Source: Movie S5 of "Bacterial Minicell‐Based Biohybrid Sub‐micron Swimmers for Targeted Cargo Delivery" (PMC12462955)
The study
The authors make minicells, chromosome-free vesicles about 400 nm across that bud off by abnormal division from an E. coli MG1655 strain lacking the minCDE operon, selected for motility. Minicells can carry flagella and display biotin on their surface. The authors purify them, load them with the anticancer drug doxorubicin (DOX), attach streptavidin-coated magnetic nanoparticles, and test their movement and drug delivery.

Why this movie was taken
It shows minicells carrying both loads, DOX (40 µg/mL, overnight incubation) and magnetic nanoparticles, called minicellDOX biohybrids. They are filmed in a microchannel by transmitted light on an inverted microscope with a 100x oil objective; the view is greyscale, with no fluorescent marker shown. A title card comes first. The movie covers conditions without and with a uniform magnetic field (about 26 mT in the paper, from two permanent magnets). Where an arrow labelled B is printed, it gives the field direction, to the right in the last frame. The label 1x indicates real-time playback; no clock is printed. Scale bar 5 µm.

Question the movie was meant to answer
How do drug-loaded, nanoparticle-carrying minicells move with and without a uniform magnetic field?

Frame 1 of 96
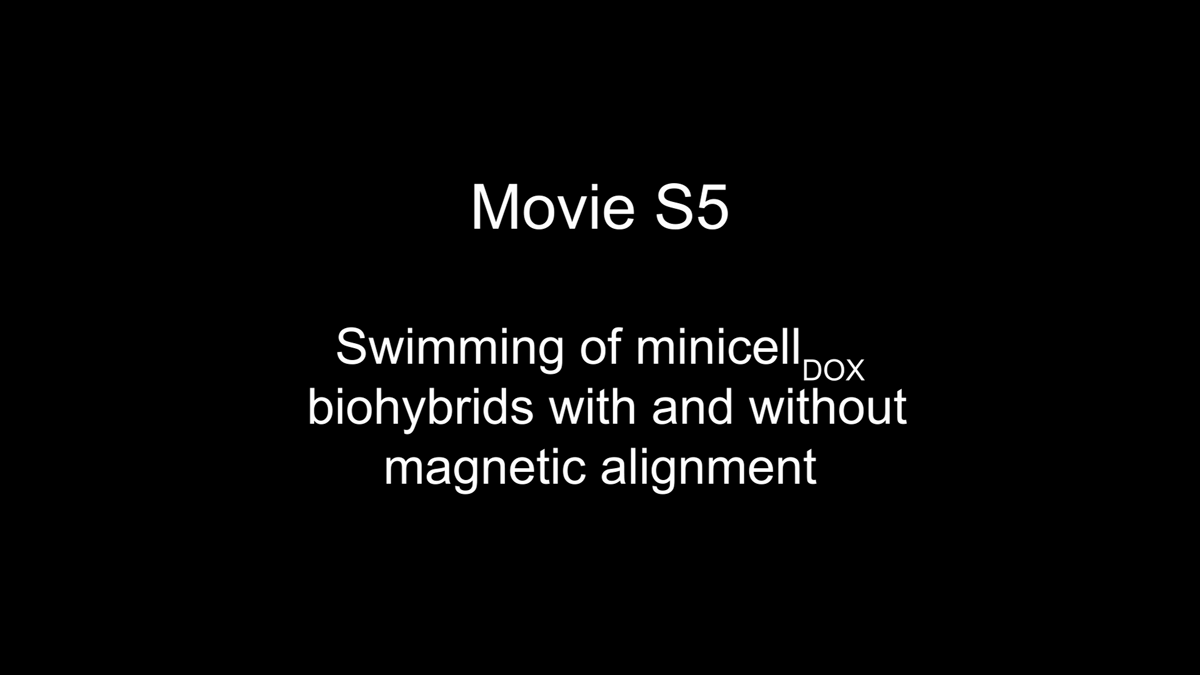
The system is a bacterial minicell turned into a swimming drug carrier. In E. coli, the Min proteins normally keep the FtsZ division ring away from the poles. Without minCDE, rings can also form near a pole and pinch off small cells that inherit membrane, cytoplasm and sometimes flagella, but no chromosome. Such a minicell cannot grow or divide, yet its inherited flagellar motors can keep turning while its membrane sustains a proton motive force. Here it also carries doxorubicin, whose classic target, chromosomal DNA, is missing, and magnetic nanoparticles held on its surface by biotin–streptavidin bonds.

The experiment asks whether motility survives both loads and whether a field can steer it. A body about 400 nm across should be turned by Brownian motion within a fraction of a second, although trailing flagella would slow this, so unaided paths should wander. A uniform field exerts torque on the nanoparticles but essentially no net pull. It should therefore set heading, while the flagella must supply the thrust; drift or flow could mimic swimming.

Only the title card is showing, naming the comparison with and without magnetic alignment. No minicell is visible, so their motility and alignment cannot yet be judged.

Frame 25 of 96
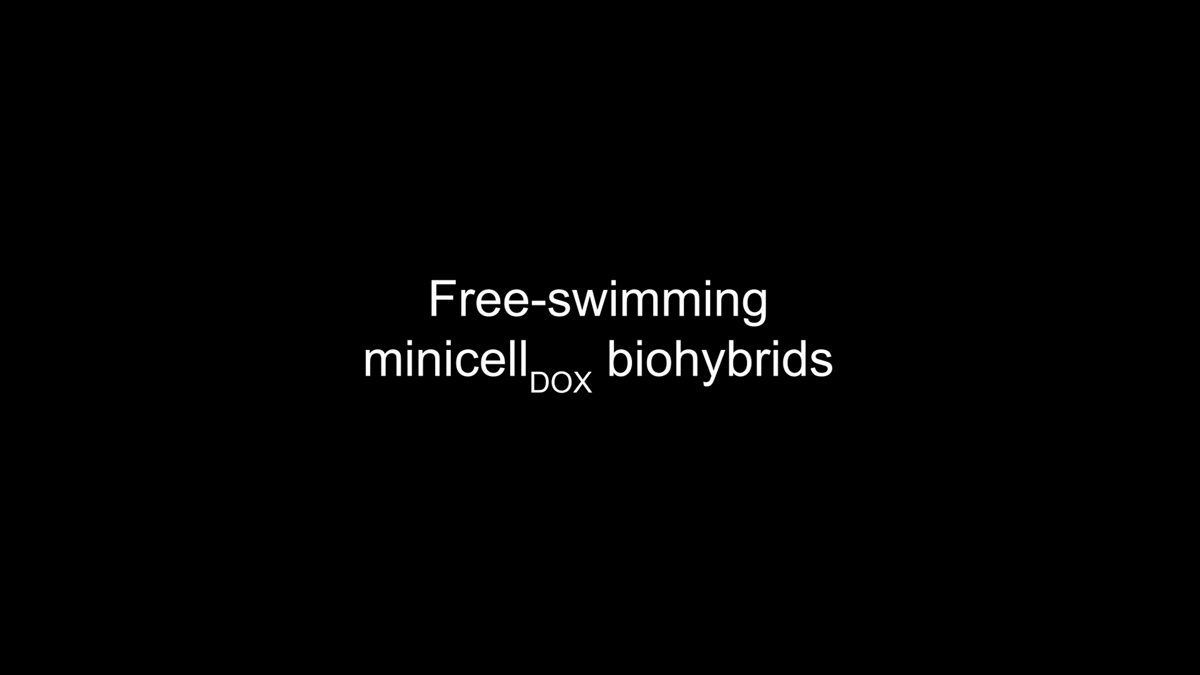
The minicells are still out of view: a second card introduces the free-swimming biohybrids, presumably the condition without the magnetic field, so nothing can yet be said about their behaviour.

This is the baseline for everything that follows. With no field torque, each minicell's heading should depend only on where its flagella happen to sit, on motor switching if it inherited working chemotaxis proteins, and on Brownian rotation. Active swimmers should therefore head in unrelated directions and outrun neighbours that only jiggle, whereas flow would carry all of them the same way. A mixed population is likely, because polar division hands out flagella unevenly and some minicells may receive none. Attached nanoparticles add drag. Immobile minicells would thus not by themselves show that doxorubicin had harmed the motors or their proton supply.

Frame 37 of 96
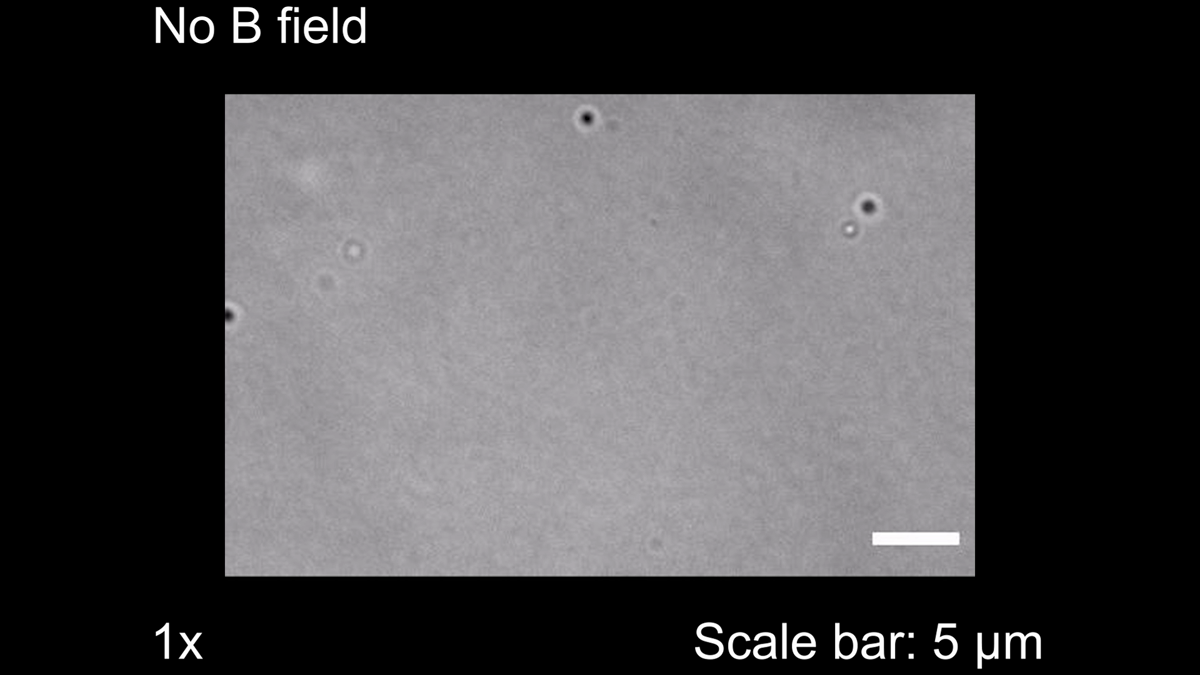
The drug-loaded minicells now appear suspended in the channel with no field acting on them, confirming that this is the undirected baseline. They are sparse, round bodies, mostly several micrometres apart, and no rod-shaped parent cells are in view, as expected if purification removed them. Some are sharp and dark while others are pale or bright-centred. These differences probably reflect depth in the channel, so contrast cannot be read as drug or nanoparticle load. If so, the bodies are spread through the fluid rather than all settled on the glass, leaving them free to swim or diffuse in three dimensions.

The sharpest dark cores are about 0.5 µm wide at half their depth, close to the nominal 400 nm once diffraction blur is allowed for, so these look like single minicells rather than clusters. One small bright body lies beside a dark one, either bound or merely passing. Flagella are too thin to see here, and this first live view cannot yet separate swimming from Brownian motion.

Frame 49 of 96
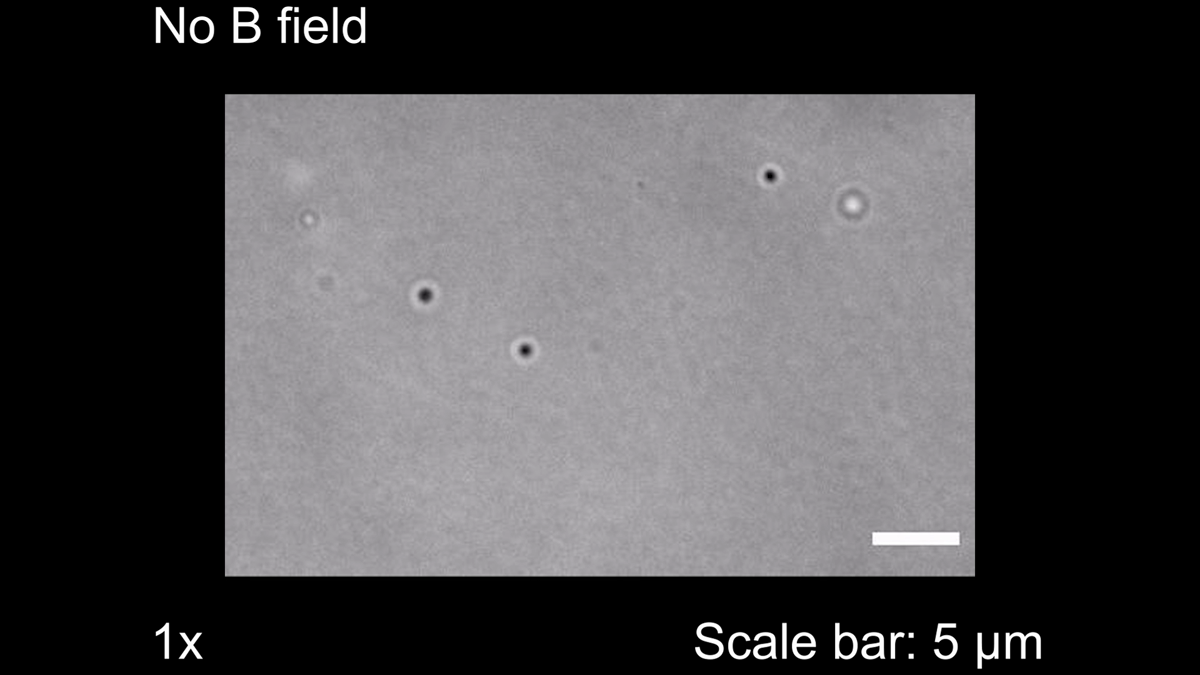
The drug- and nanoparticle-loaded minicells are swimming, and without a field each holds its own heading. One travels about 14 µm toward the bottom of the view, a second curves gently about 11 µm rightward, and a third goes about 6 µm the opposite way. A shared current would carry them all alike, so it cannot explain these diverging tracks; a pale body beside the second one's path does not move at all and is probably stuck to glass, so it says nothing about flow. Diffusion would give back-and-forth steps rather than such sustained progress, so at least the two longest tracks point to working flagellar motors, and hence a proton motive force that survived doxorubicin loading.

These paths are straighter than free Brownian turning of a 400 nm body would allow; trailing flagella or a larger body probably resist it. Flagellated E. coli minicells from a related strain also swim in runs separated by tumbles (PMC12203475). The third minicell crosses the small bright body and leaves it behind without dragging it along, so they were passing, not bound. That slower body and another pale one drift only a few micrometres, consistent with weak propulsion or diffusion.

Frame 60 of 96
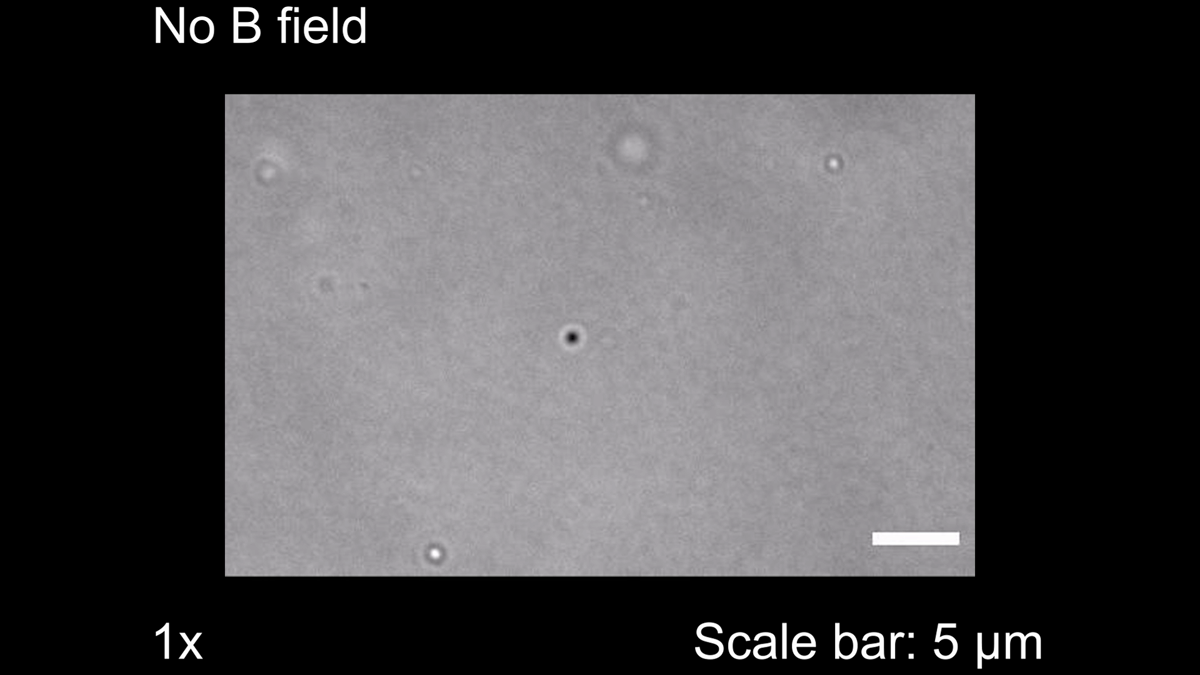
The loaded minicells keep swimming on separate headings, strengthening the case that their flagellar motors still run with drug and nanoparticles aboard. The three I followed before carry on: one covers another 13 µm or so downward, bending left at the end, one about 9 µm rightward, and one about 8 µm leftward. That last track now also looks too sustained for diffusion. None reverses or stops abruptly, so I see no clear tumble; the bends could come from rotational Brownian motion or off-centre thrust.

They also move in depth. The leftward swimmer turns from dark to bright and then blurs as it passes through focus, and the downward one brightens late, while the rightward one stays dark, near one depth. A slower pale body sharpens instead, apparently moving the opposite way in depth, so settling alone cannot explain these shifts. The two slow bodies drift 3–4 µm in similar directions, so weak flow may contribute there, but not to the opposed swimmers.

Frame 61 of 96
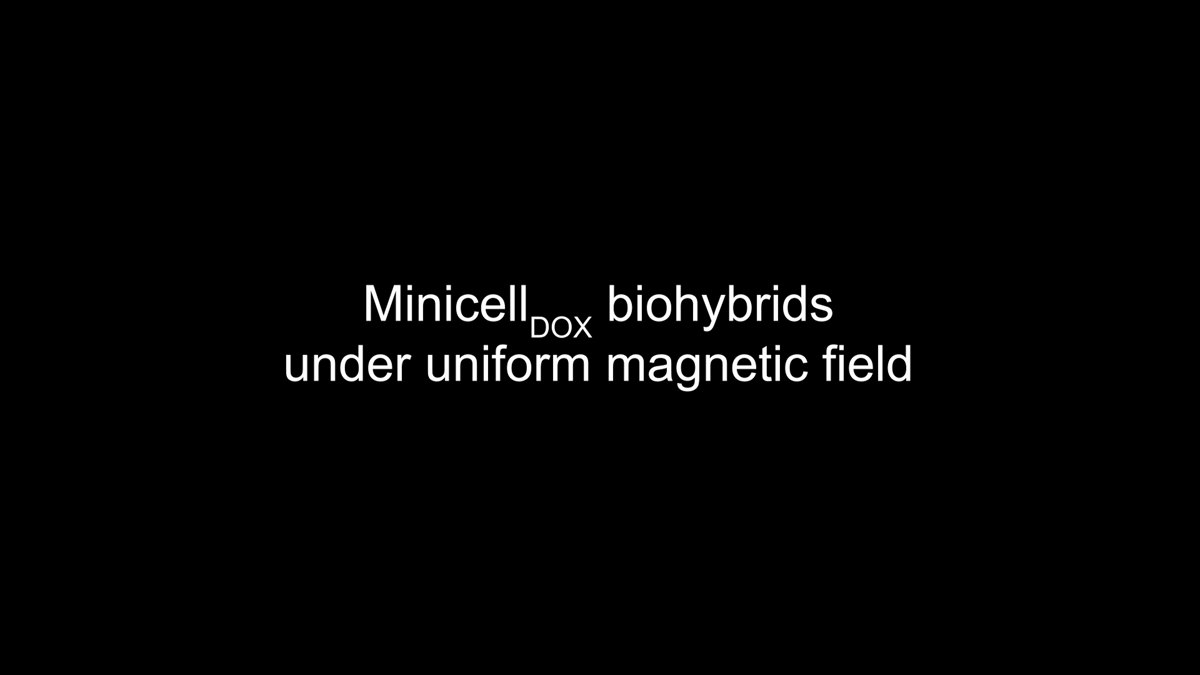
The minicells are out of view again behind a card announcing the uniform-field condition, so the no-field baseline is closed: three loaded swimmers on separate headings, each apparently driven by its own flagella.

The field's effect should depend on how the nanoparticles sit on each minicell. Biotin probably captures them at scattered sites, with no fixed relation to the flagella. The field would turn a minicell's net magnetic axis, but the thrust may point along that axis, against it or at an angle. Steered minicells could therefore swim both with and against the field, and those with few particles, or evenly spread ones, might hardly align.

Straighter, more parallel tracks would support magnetic steering, while non-motile bodies should go on jiggling without net progress. If those bodies also move along the field, flow or a residual field gradient becomes the likelier cause.

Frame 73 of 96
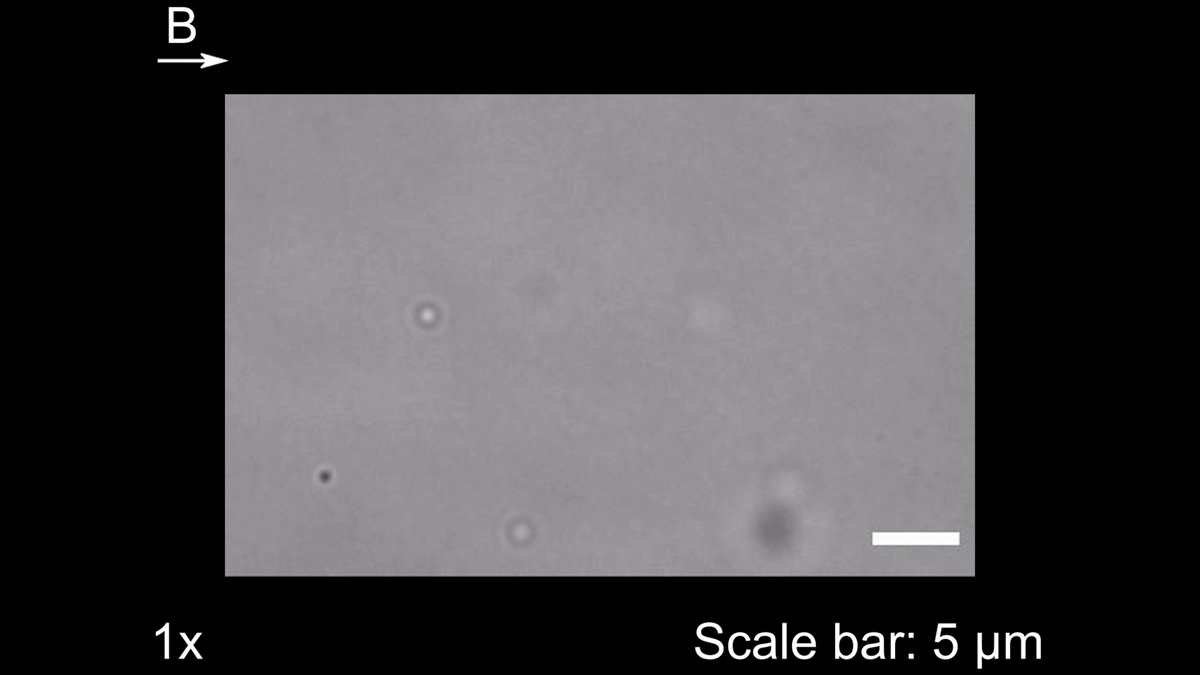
The loaded minicells are now in a field pointing rightward, so their nanoparticles should be feeling a torque that holds each one's net magnetic axis near that direction against Brownian rotation. This first view cannot show whether that happens. The bodies look round and their flagella are unresolved, so orientation must be read from their tracks.

The minicells remain dispersed: three clear bodies and a large blurred one lie more than 10 µm apart from their nearest neighbours. Magnetised particles can attract end to end and form chains along a field, but no such chains appear, probably because the suspension is sparse and each minicell's moment small. The blurred body, over 2 µm across, could be an out-of-focus minicell or a cluster. A faint body beside it is offset mostly across the field, giving no sign of magnetic chaining; the two may simply overlap at different depths.

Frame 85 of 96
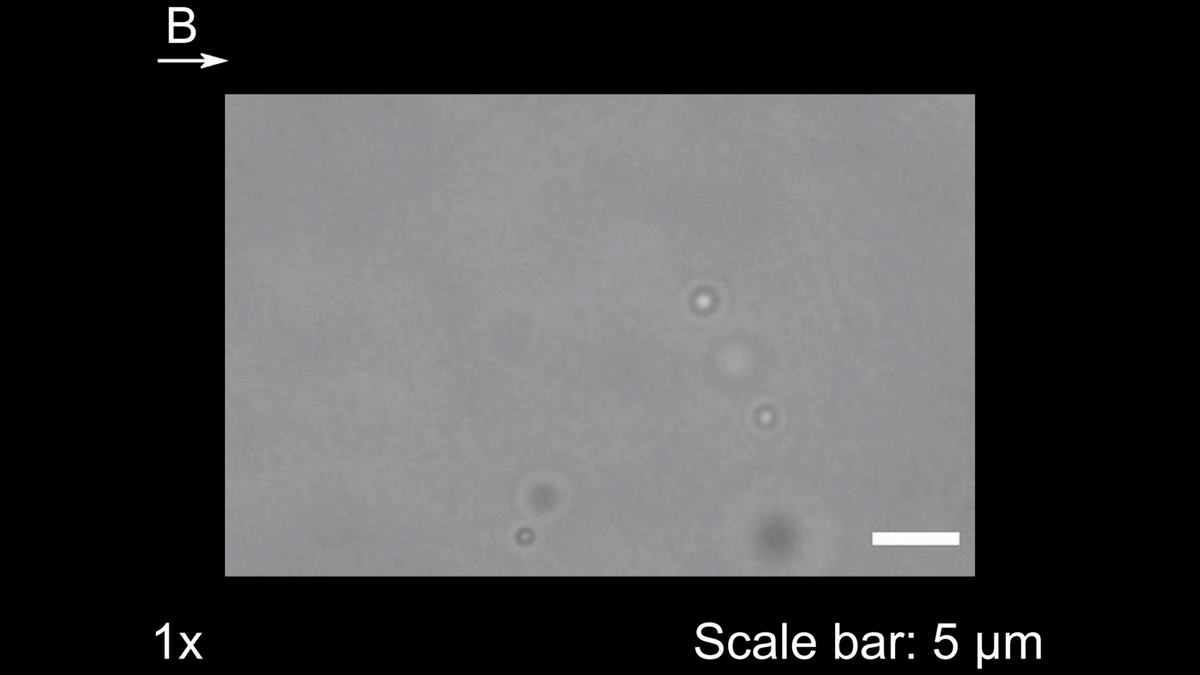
Two loaded minicells now swim nearly parallel along the field, as expected if magnetic torque sets their heading while flagella supply thrust. One covers about 16 µm and the other about 13 µm, each straying only 1–2 µm sideways, and the second blurs as it moves in depth. They progress only slightly farther than the faster no-field swimmers over a similar interval, so these tracks do not require a magnetic pull. Nor are they straighter than the best no-field track, so the hint of steering lies in their shared direction.

Their neighbours argue against flow. One jiggles in place while changing focus, the large blurred body barely shifts, and a pale one creeps about 3 µm obliquely, less than 2 µm of it along the field. The faint body that overlapped the large one first edges about 1 µm toward it, then turns and moves steadily away, about 5 µm across the field, passing through focus on the way. They were not bound, and so steady a retreat makes weak swimming likelier than diffusion; perhaps it carries too few particles to align. Two aligned tracks support steering, but one no-field swimmer also headed this way, so chance remains possible.

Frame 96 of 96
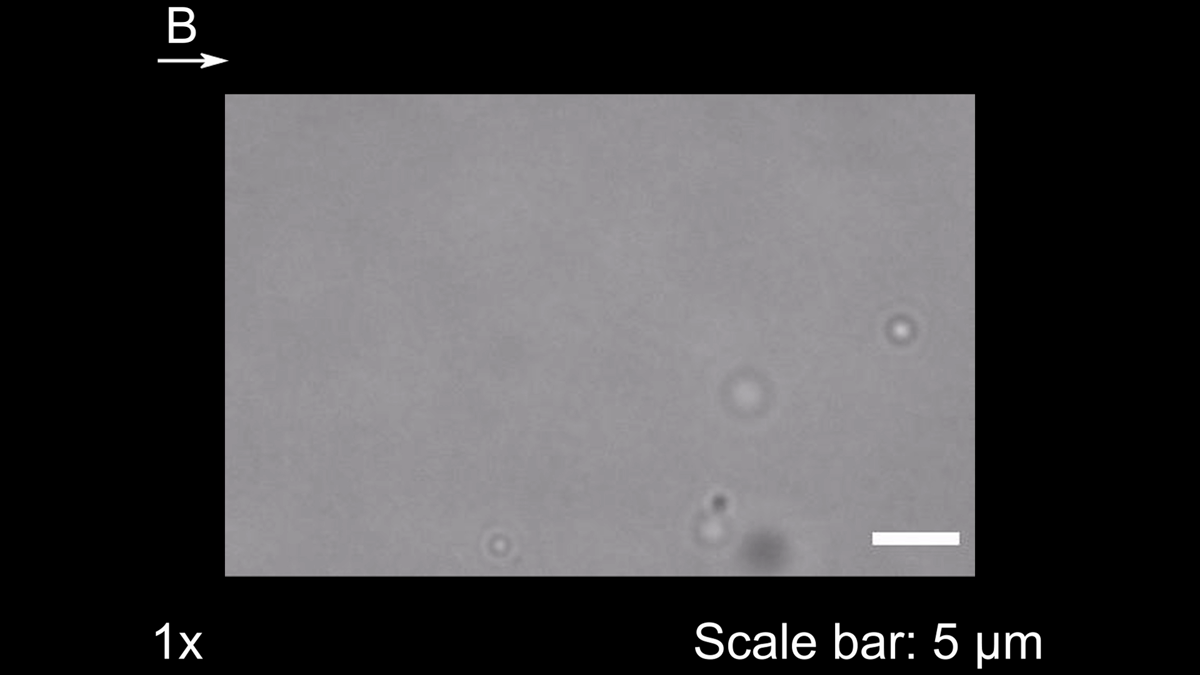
The two loaded swimmers keep following the field, as expected if magnetic torque holds their headings while flagella keep supplying thrust. One advances another 11–12 µm with under 2 µm of sideways drift, and the other about 10 µm almost straight, sharpening as it returns toward focus. Over both intervals they travel roughly 28 and 23 µm, each ending within about 4° of the field direction. The straightest no-field swimmer held its heading just as well, so the evidence for steering is their common direction rather than their straightness. Their progress resembles the no-field swimmers', fitting a field that steers without adding propulsion.

A third minicell, the faint one I followed before, reverses again and travels about 7 µm back across the field, also slipping about 3 µm against it. It is likely weakly motile and poorly magnetised; such repeated sustained excursions make diffusion alone less convincing. It ends beside the second swimmer, overlapping it in the image, but their opposite contrast suggests different depths and nothing shows they bind.

The slower bodies shift only 1–2 µm, none appreciably along the field, again arguing against flow or magnetic pull. Slight shared sideways movement may be weak drift. With two aligned swimmers and no field reversal, the clip supports steering of drug-loaded minicells but cannot show how many respond.

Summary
E. coli lacking Min proteins can divide near a pole, releasing a chromosome-free minicell that may inherit flagella. Proton-driven motors can then supply thrust, while surface nanoparticles let a field turn the body.

After title cards (frames 1–36), drug-loaded minicells appear without a field. Between frames 37 and 60, three swim persistently on unrelated headings, with net displacements of about 27, 20 and 14 µm. Two slower free bodies drift about 4 and 7 µm in similar directions, perhaps with weak flow, but flow cannot explain the swimmers' divergence. Several minicells also change focus, indicating movement in depth.

After another card (frames 61–72), the field points rightward. Between frames 73 and 96, two swimmers advance about 28 and 23 µm along it, ending under 2 µm off line. Their progress over the same number of frames resembles the no-field swimmers', so the field probably sets heading without adding thrust. Other bodies barely move or travel mostly across the field. With no printed clock, I give frames rather than seconds.

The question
Partly answered. Without a field, doxorubicin- and nanoparticle-carrying minicells can still swim, each on its own heading (frames 37, 49 and 60). With a uniform field, two swim nearly straight along it (frames 73, 85 and 96), while slow neighbours move at most 2–3 µm along it and some slip the other way, which argues against flow or magnetic pull.

Steering is therefore the best explanation, but not proven. The aligned tracks are no straighter than the straightest no-field track, so the evidence is their common direction. Only two aligned swimmers appear, they are probably different individuals from those filmed without a field, and one no-field swimmer also went rightward. In this clip the field is never turned, and no unloaded or particle-free minicells are shown, so the costs of loading and the responding fraction remain unknown. The study's Movie S3 supports the mechanism: minicell biohybrids, not labelled as drug-loaded, trace square paths as the field is turned in steps.

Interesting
1. Without a field, three swimmers hold their headings well and show no clear tumbles, although minicells from a related strain do run and tumble (PMC12203475). Trailing flagella may resist Brownian turning, or motor switching may be weak or simply rarer than this short clip can catch. I am confident about the persistence, but not the cause. Longer fast tracking with labelled flagella, plus minicells from a cheY deletion strain, would test this.

2. Both aligned swimmers go with the field, none against it. That is not a rule: in Movie S2, two tracked biohybrids, not labelled as drug-loaded, swim with a 26 mT field and a third swims against it. Each minicell's magnetic axis may therefore be fixed relative to its flagella, with the polarity set by how particles happened to attach. I am confident that both directions occur, less so about the cause. Reversing the field would test it: a fixed moment should make each swimmer U-turn, whereas particles without one should let it carry straight on.

3. Neighbouring bodies differ greatly in motility, and one probably weak swimmer reverses twice across the field. Unequal inheritance of flagella, failing proton motive force or uneven particle load could explain this; in related minicells that had flagella, only about 11% carried more than one (PMC12203475). The differences are clear; their cause is not, and some bodies may be debris. Imaging labelled flagella, membrane potential and nanoparticles in the same tracked minicells would separate these.

